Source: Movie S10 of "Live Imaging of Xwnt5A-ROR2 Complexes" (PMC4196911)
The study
The authors made an EGFP-tagged version of the Xenopus non-canonical Wnt ligand Wnt5A (Xwnt5A-EGFP), tested whether it is biologically active, and imaged it in living tissue together with its co-receptor ROR2, tagged with mCherry.

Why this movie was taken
It is the longer live recording of ligand and co-receptor expressed together; other movies show each one without the other tagged protein. The tissue is a dorsal marginal zone explant from a Xenopus embryo at stage 10.5 (onset of gastrulation). For the matching figure, 150 pg Xwnt5A-EGFP mRNA and 40 pg ROR2-mCherry were co-injected into the two dorsal blastomeres at the eight-cell stage, and explants were cut at stage 10.25. Single panel, two-colour overlay: green is Xwnt5A-EGFP, red is ROR2-mCherry; overlap looks yellow. Spinning disc microscopy at room temperature; optical sections 0.5 µm apart, every 20 s for 10 min (31 frames, clock printed). Whether frames are single sections or projections is not stated. Scale bar length not given.

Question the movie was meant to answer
Where in the cells are the ligand and the co-receptor when both are present, how do their distributions compare, and do they change over time?

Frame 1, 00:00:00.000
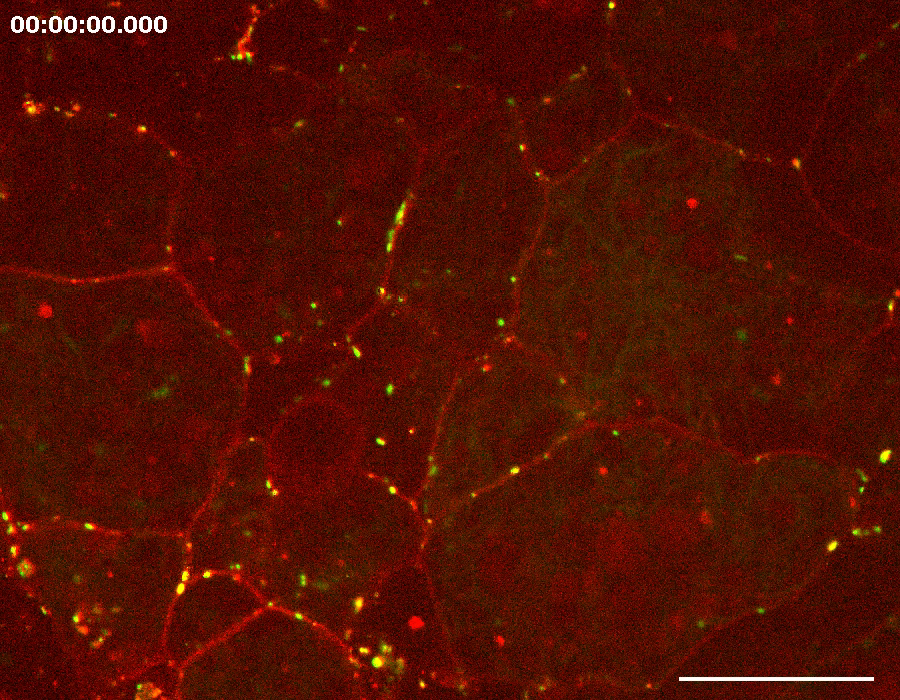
The dorsal marginal zone is the tissue that will shortly drive gastrulation by convergent extension, and in Xenopus non-canonical Wnt5A signalling is known to help control those movements. Wnt5A is lipid-modified, made in the ER, secreted, and thought to stay close to membranes and matrix rather than diffuse freely. ROR2, a single-pass receptor tyrosine kinase, binds it through an extracellular cysteine-rich domain. Here the same blastomere lineage expresses both, so cells can be both source and receiver, and the question is where the two proteins meet and whether those meeting sites persist.

At the start, ROR2-mCherry lines the cell-cell contacts as an almost continuous but uneven coat, as expected for a plasma-membrane receptor. Xwnt5A-EGFP instead collects in discrete puncta and a few elongated patches strung along these contacts, many coinciding with ROR2, so the ligand occupies only parts of the receptor-bearing membrane. Away from the borders lie ligand-rich spots, ROR2-only round bodies and mixed clusters, probably secretory or endocytic compartments; one frame cannot say which. A faint EGFP meshwork inside some cells is probably ligand in the ER. Overlap at this resolution shows proximity, not binding, and expression differs between cells.

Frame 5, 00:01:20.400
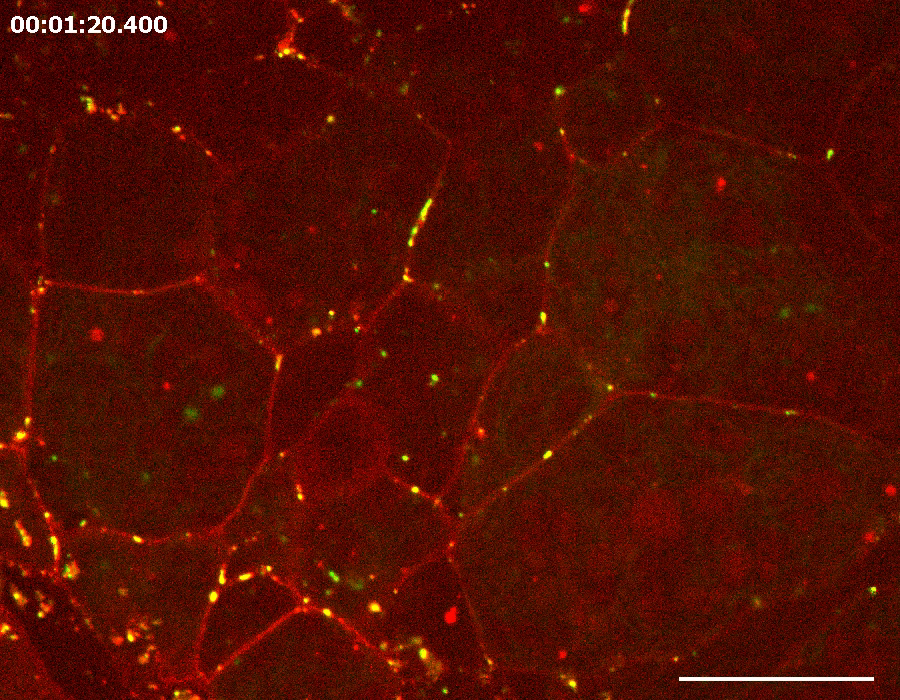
The ligand–receptor meeting sites hold their places on the membrane, while material inside the cells moves. The explant slides as a sheet, quickly at first and then slowing, probably from settling or relaxation after cutting. Relative to their contacts, the long Xwnt5A patch on the central border and the paired puncta beside the small lower-left cell persist for all 80 s. Ligand held this way is better explained by anchoring, through ROR2, other receptors or matrix, than by free diffusion.

In the large left cell, an elongated Xwnt5A-only body and a dimmer spot already beside it become two equally bright, round spots, and the distance between them doubles between 0:20 and 1:20. Two neighbouring compartments moving apart explain this better than one splitting. ROR2-only bodies mostly travel with their cells.

Several contact patches now overlap ROR2 more fully, but this need not mean recruitment: the gain comes mainly in the first 40 s, while the sheet slides fastest, and the two proteins' signals appear to shift by different amounts then, as they would if recorded in sequence. Some initial ligand-only membrane spots were therefore probably misregistered. Fading of the ER-like meshwork and some right-hand borders probably reflects a changed focal level.

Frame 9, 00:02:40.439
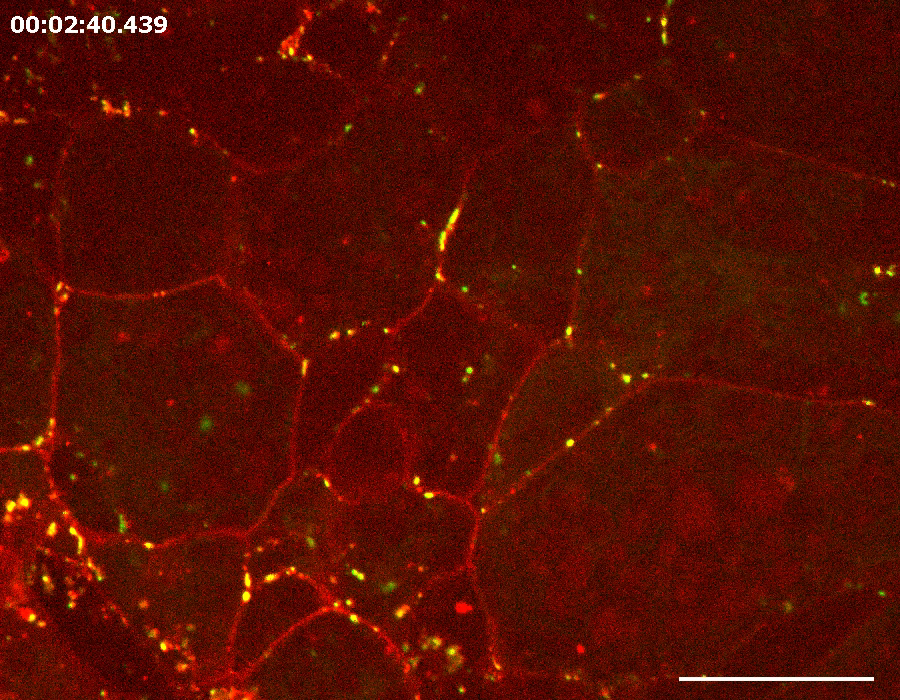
The membrane-bound ligand sites stay put even as the cells beneath them change shape. The long Xwnt5A patch on the central border, the spot on the oblique border to its lower right and the pair beside the small lower-left cell all persist with ROR2, now for 160 s. Movement no longer looks like simple sheet sliding: borders of the large right-hand cells shift farther than those on the left, so these cells widen, probably by spreading or relaxing, though a changed optical level could contribute. A small central cell gains a sharp ROR2 outline, more likely entering the section than making new receptor membrane.

Just inside the large left cell's lower corner, a mixed spot near the contact gives way within 40 s to an elongated, ligand-rich structure that then remains. It could be an endocytic tubule, a carrier docking or membrane folding; its direction of traffic is unresolved. The same cell's two Xwnt5A-only bodies separate further, then stop, without visibly acquiring ROR2. Ligand therefore also occupies a pool distinct from the receptor.

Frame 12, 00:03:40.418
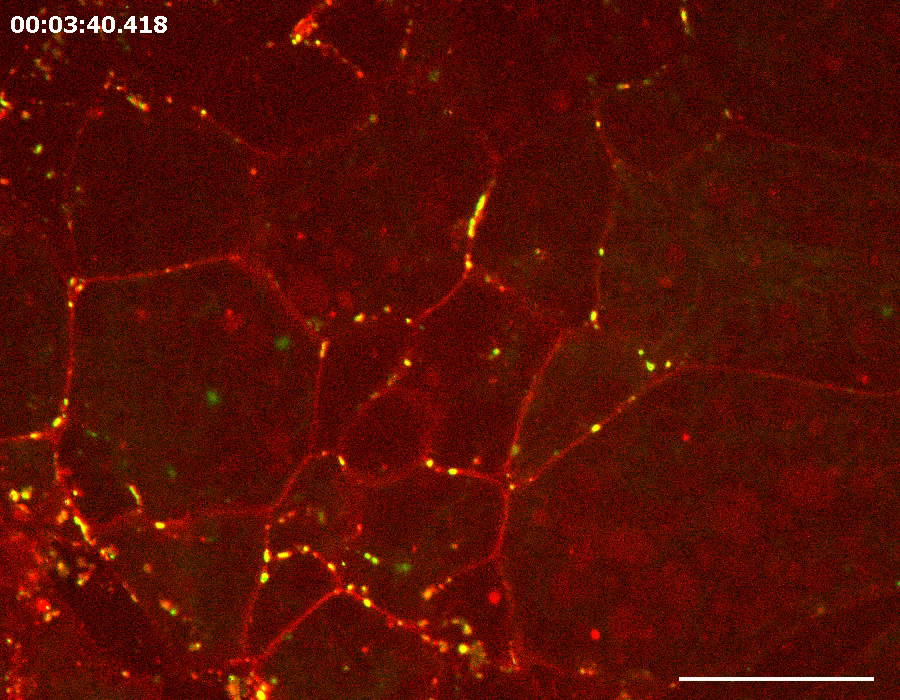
The two ligand populations now separate clearly by behaviour: Xwnt5A at cell contacts stays anchored, while ligand inside the cell is transported. The long patch on the central border, the spot on the oblique border and the pair beside the small lower-left cell all keep their ROR2 overlap as the tissue drifts, now for 220 s. That suggests a long-lived assembly, though individual molecules could still exchange within it.

In the large left cell, the upper Xwnt5A-only body travels toward the upper-right contact faster than the cell itself moves, while its partner lags. The earlier stop was therefore only a pause. Intermittent, directed movement suggests motor-driven transport, perhaps secretory, but no fusion is seen and it gains no visible ROR2.

The elongated structure near that cell's lower-left corner tilts, and ROR2 overlaps it more, but it neither leaves nor merges. This favours a tethered tubule or membrane fold over a passing carrier. The adjacent ROR2 border becomes diffuse, probably because the membrane slants through the section.

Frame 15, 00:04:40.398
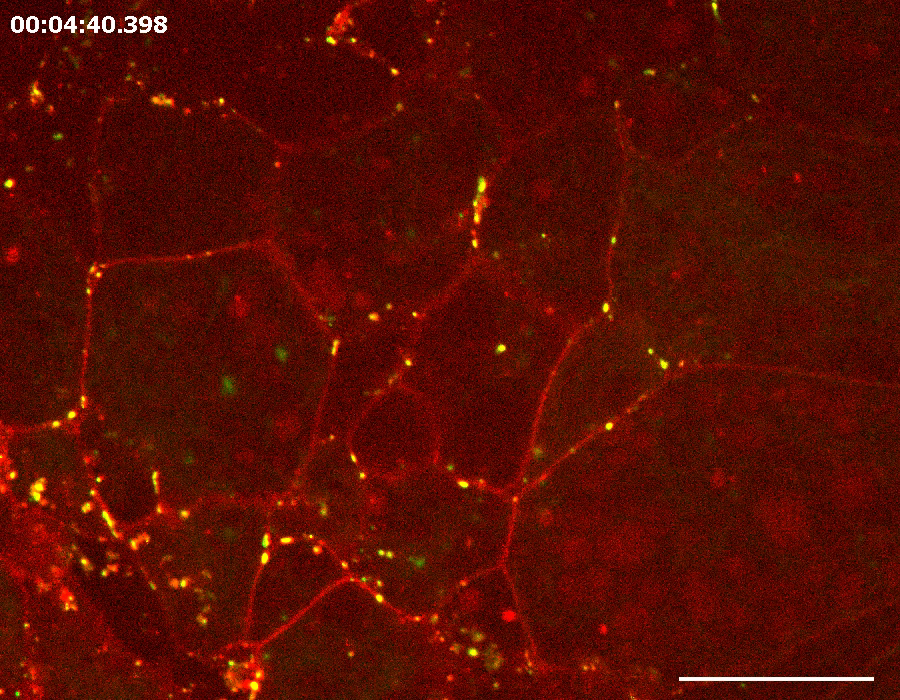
The anchored ligand-receptor sites persist for 280 s, but their internal arrangement is not fixed, and one mixed body now appears to leave the membrane. A round body carrying both proteins shows up just inside the small triangular cell at 4:40, next to a mixed spot on its upper contact whose ligand signal dips by about a third in the same 20 s. That fits ligand and receptor being taken up together, though arrival from another optical level would look similar.

The long patch on the central border, previously almost continuous, becomes a row of beads within about 40 s: an Xwnt5A-rich upper end, a ROR2-rich middle and mixed spots below. This could be real redistribution or tilt through the section. The oblique-border spot and the lower-left pair, which flanks the triangular cell, keep their overlap.

In the large left cell, the upper Xwnt5A-only body moves back toward its partner, mostly in the first 20 s, then keeps pace with it. Such reversal fits bidirectional transport and weakens the earlier idea of delivery toward the contact.

The elongated structure stands upright, its foot meeting a ROR2-lined contact that peaks toward it. It also edges a dimmer area that may be a weakly expressing neighbour, so it may be part of a cell-cell contact.

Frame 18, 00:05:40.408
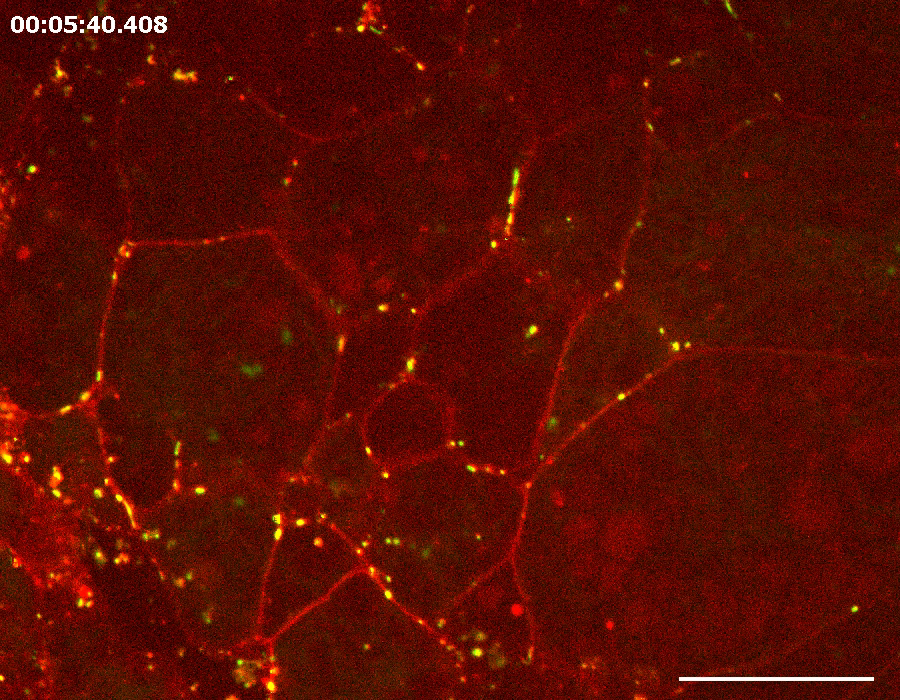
The anchored ligand-receptor sites survive differential tissue deformation, while bodies inside cells keep moving. Upper cells shift more than those below, and the large left cell narrows by about a tenth as its left side moves toward a nearly stationary right side, a shear that probably reflects relaxation or early cell movement. The oblique-border spot and lower-left pair keep their ROR2 overlap, now for 340 s. On the central border, the beads merge back into a nearly continuous streak, Xwnt5A-rich at its upper end, so the beading was reversible: local rearrangement or a changing tilt, not disassembly.

In the small triangular cell, the mixed body moves inward to about twice its first distance from the contact spot, still carrying ligand and ROR2. Steady inward movement strengthens the case for joint uptake. A spot in the central cell also advances relative to both side borders; its ROR2 drops out for one frame but otherwise overlaps the ligand. In the large left cell, the two Xwnt5A-only bodies draw closer, and the lower looks two-lobed, possibly dividing or overlapping another compartment.

The elongated structure resolves into beads rising from the ROR2-lined contact along the dim pocket's edge. My tubule interpretation now looks unlikely; it is probably a punctate contact bounding a weakly expressing cell.

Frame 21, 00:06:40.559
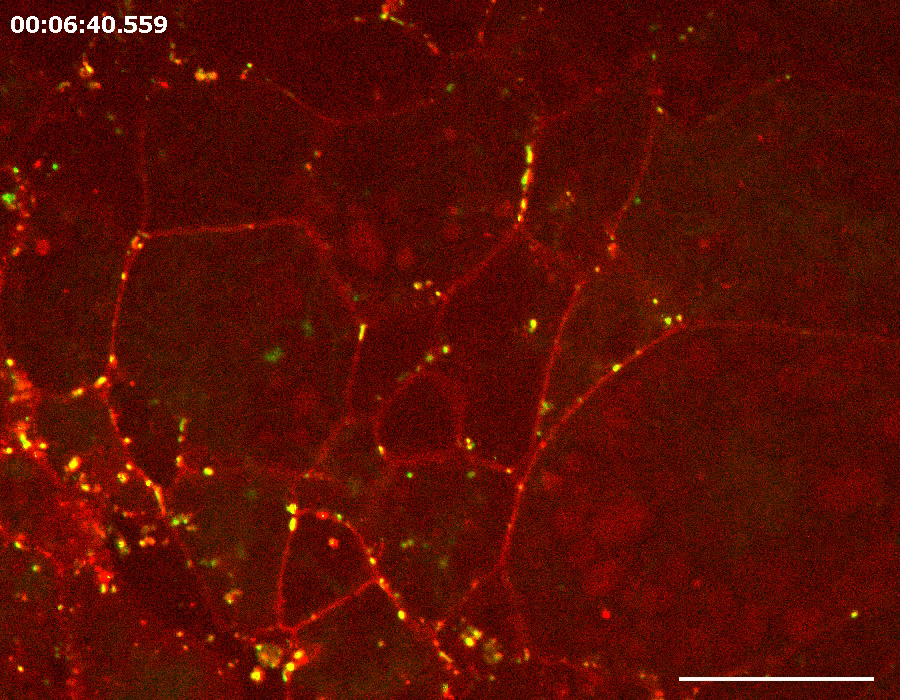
The anchored ligand-receptor sites last while the cells around them rearrange, but not every contact site is so stable. The oblique-border spot and the lower-left pair keep their ROR2 overlap, now for 400 s. Beside that pair, the rod-shaped mixed site on the triangular cell's upper contact, steady for six minutes, loses most of its Xwnt5A at 6:00, regains it at 6:20 and loses it again at 6:40, while ROR2 there barely changes. Ligand may be leaving and returning, or moving in depth. The mixed body inside the same cell stays clear of the membrane and keeps both proteins.

The central patch breaks into beads again, and its upper end, recently Xwnt5A-rich, overlaps ROR2 more. The punctum above the small round cell becomes an oblique row within 40 s, and most beads right of that cell fade; the round cell's outline dims too, so a tilted or shifted section may explain both.

To the right, a wedge-shaped cell's lower tip appears to withdraw, leaving a short shared border below. That could be early neighbour exchange or a different optical level. Its ligand-rich body ends against the narrowing wedge's border, not necessarily by transport.

In the large left cell, the two Xwnt5A-only bodies simply travel with the cell. A ROR2-lined border emerges along its base and meets the beaded structure, strengthening the contact interpretation.

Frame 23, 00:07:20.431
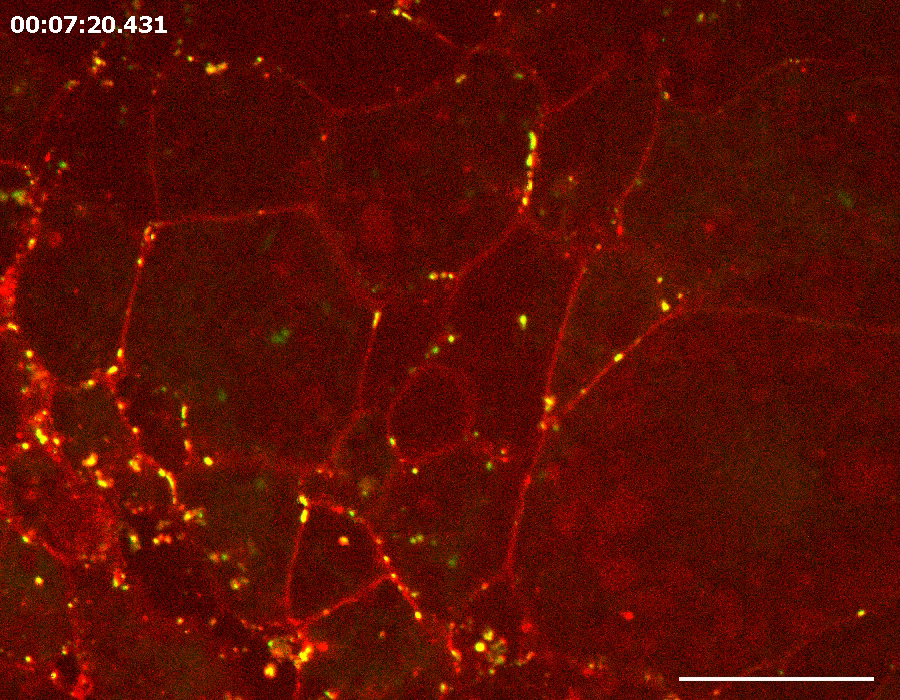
The core ligand-receptor sites hold on for 440 s: the oblique-border spot and the lower-left pair keep their ROR2 overlap. The central patch stays a row of beads, its upper end again slightly richer in Xwnt5A. The rod-shaped site beside the pair, however, has now lost its ligand entirely and remains as a ROR2 patch, so receptor can outlast ligand at a contact. The mixed body inside the triangular cell still carries both.

Upper cell borders sharpen while several lower ones fade, including the link between the small round cell and its right-hand neighbours, probably because the tissue is tilting or shifting through the section. A faint ROR2 border also emerges beside the isolated mixed spot at lower right, so some apparently free puncta may lie on contacts that were out of focus.

The wedge cell's tip continues to rise relative to nearby borders. Its formerly ligand-rich body now overlaps ROR2 strongly at that narrowing tip, fitting either encounter with receptor-bearing membrane or optical merging.

The central cell's mixed spot moves against its cell's drift, supporting active transport. In the large left cell, the upper Xwnt5A-only body fades and a third one nearer the base, faint at 6:40, brightens, more likely moving in depth than being destroyed or made.

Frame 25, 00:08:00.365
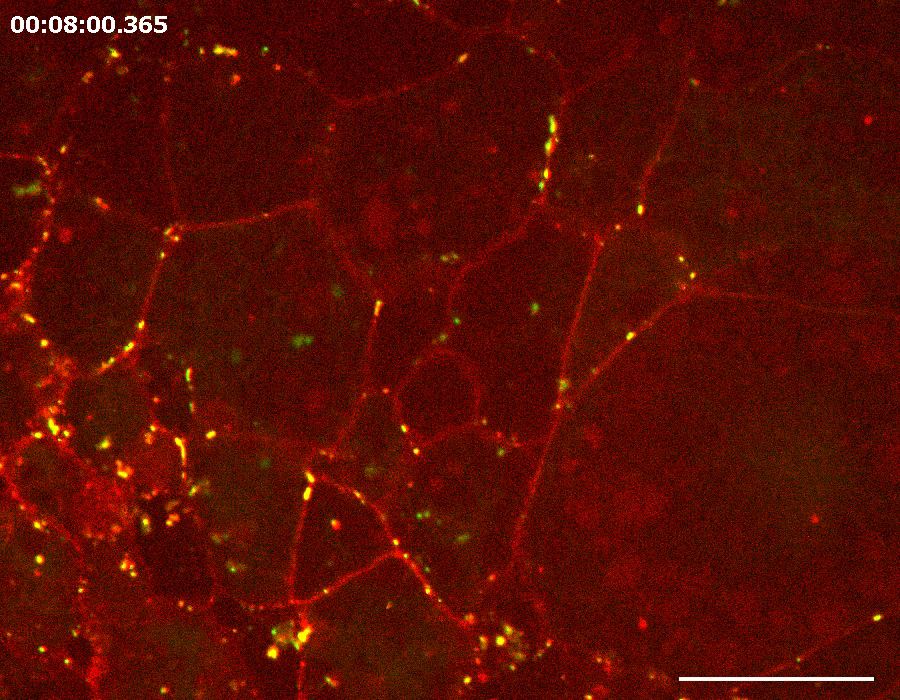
The core ligand-receptor sites persist for 480 s while the tissue around them deforms: the oblique-border spot, the lower-left pair and the beaded central patch all stay with their contacts. The large left cell's cross-section shrinks, its left side and base moving inward while its right side barely shifts. That could be contraction or a section through a narrower level. A changing level is likely to contribute, since new borders emerge beside its upper-left corner and around the dim cell below. The small round cell's right-hand link reappears, so its earlier fading was probably optical.

Ligand-receptor overlap elsewhere is less stable. At the lower end of an upper-right contact, a ROR2-rich spot regains Xwnt5A within 20 s; it had carried both at 7:00, so ligand returning into focus or refilling a lasting receptor patch fits better than first capture. The rod beside the lower-left pair goes the other way: its leftover ROR2 fades by 7:40. At the wedge tip and the beaded contact's lower end, ROR2 fades more than ligand.

Two moving bodies also diverge. The one in the triangular cell goes deeper and keeps both proteins, ligand and ROR2 now partly side by side. The central cell's mixed spot loses most of its ROR2 and dims.

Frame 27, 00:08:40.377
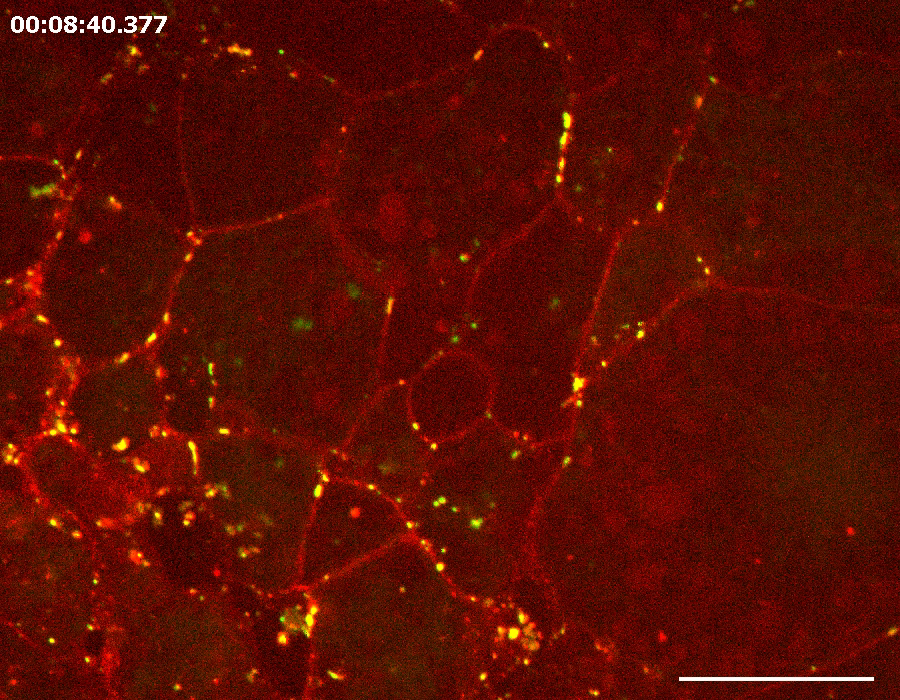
The core ligand-receptor sites persist for 520 s: the oblique-border spot, the lower-left pair and the central patch keep their overlap. The central patch remains a row of beads with its upper two now touching, its length almost unchanged. Along the large left cell's left border, a string of closely spaced spots resolves into separate puncta.

The body that moved into the triangular cell loses more than half its Xwnt5A signal within 40 s while its ROR2 signal stays level. A ligand-only loss inside a probable endosome could mean separation or breakdown of the ligand. It could also mean acidification, since GFP tags are quenched in acidic compartments where mCherry still shines (PMC6961211). The ligand side rotating out of the section is also possible.

At the wedge tip, ROR2 overlap returns strongly within 20 s and remains at 40 s, either receptor reassembling there or a lasting site going in and out of focus. The oblique-border spot, which lies on the wedge's right border, keeps its form but gains smaller Xwnt5A-containing puncta just inside the wedge, probably entering focus as that border slants.

In the large left cell, one Xwnt5A-only body shifts against the cell's drift while another travels with it, supporting independent intracellular movement. Ligand-rich spots below the small round cell brighten abruptly in the last 20 s, more likely entering focus than newly synthesised.

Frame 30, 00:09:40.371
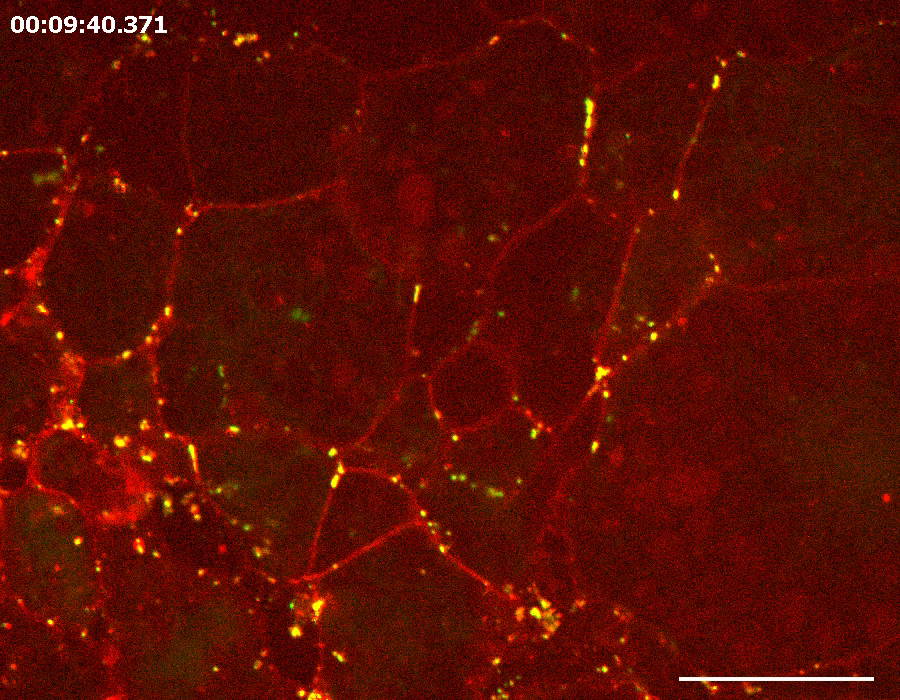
The core ligand-receptor sites persist for 580 s. The oblique-border spot and lower-left pair keep their ROR2 overlap, while the upper beads of the central patch fuse again into an Xwnt5A-rich streak, with separate beads below. A second site on the upper-right contact, at its upper end, starts ROR2-rich, gains about three times the ligand signal by 9:00 and stays mixed. The site at that contact's lower end has also kept both proteins, so both look durable once ligand is present.

In the triangular cell, the internal body loses nearly all its remaining ligand signal by 9:00 while its ROR2 holds. The whole body then leaves the section, so its later content cannot be followed here.

Below the wedge tip, the contact changes course within 20 s: the steep border fades and an oblique one links the tip to the round cell's puncta. The Xwnt5A-containing spots on the old course remain, now without a clear ROR2 border. The contact may have shifted and left ligand behind, but such an abrupt change more likely reflects a slanted membrane crossing another optical level.

One Xwnt5A-only body in the large left cell disappears while another remains, and the beaded contact there dims, again probably from depth. The ligand-rich spots below the round cell stay bright until the last 20 s, then dim.

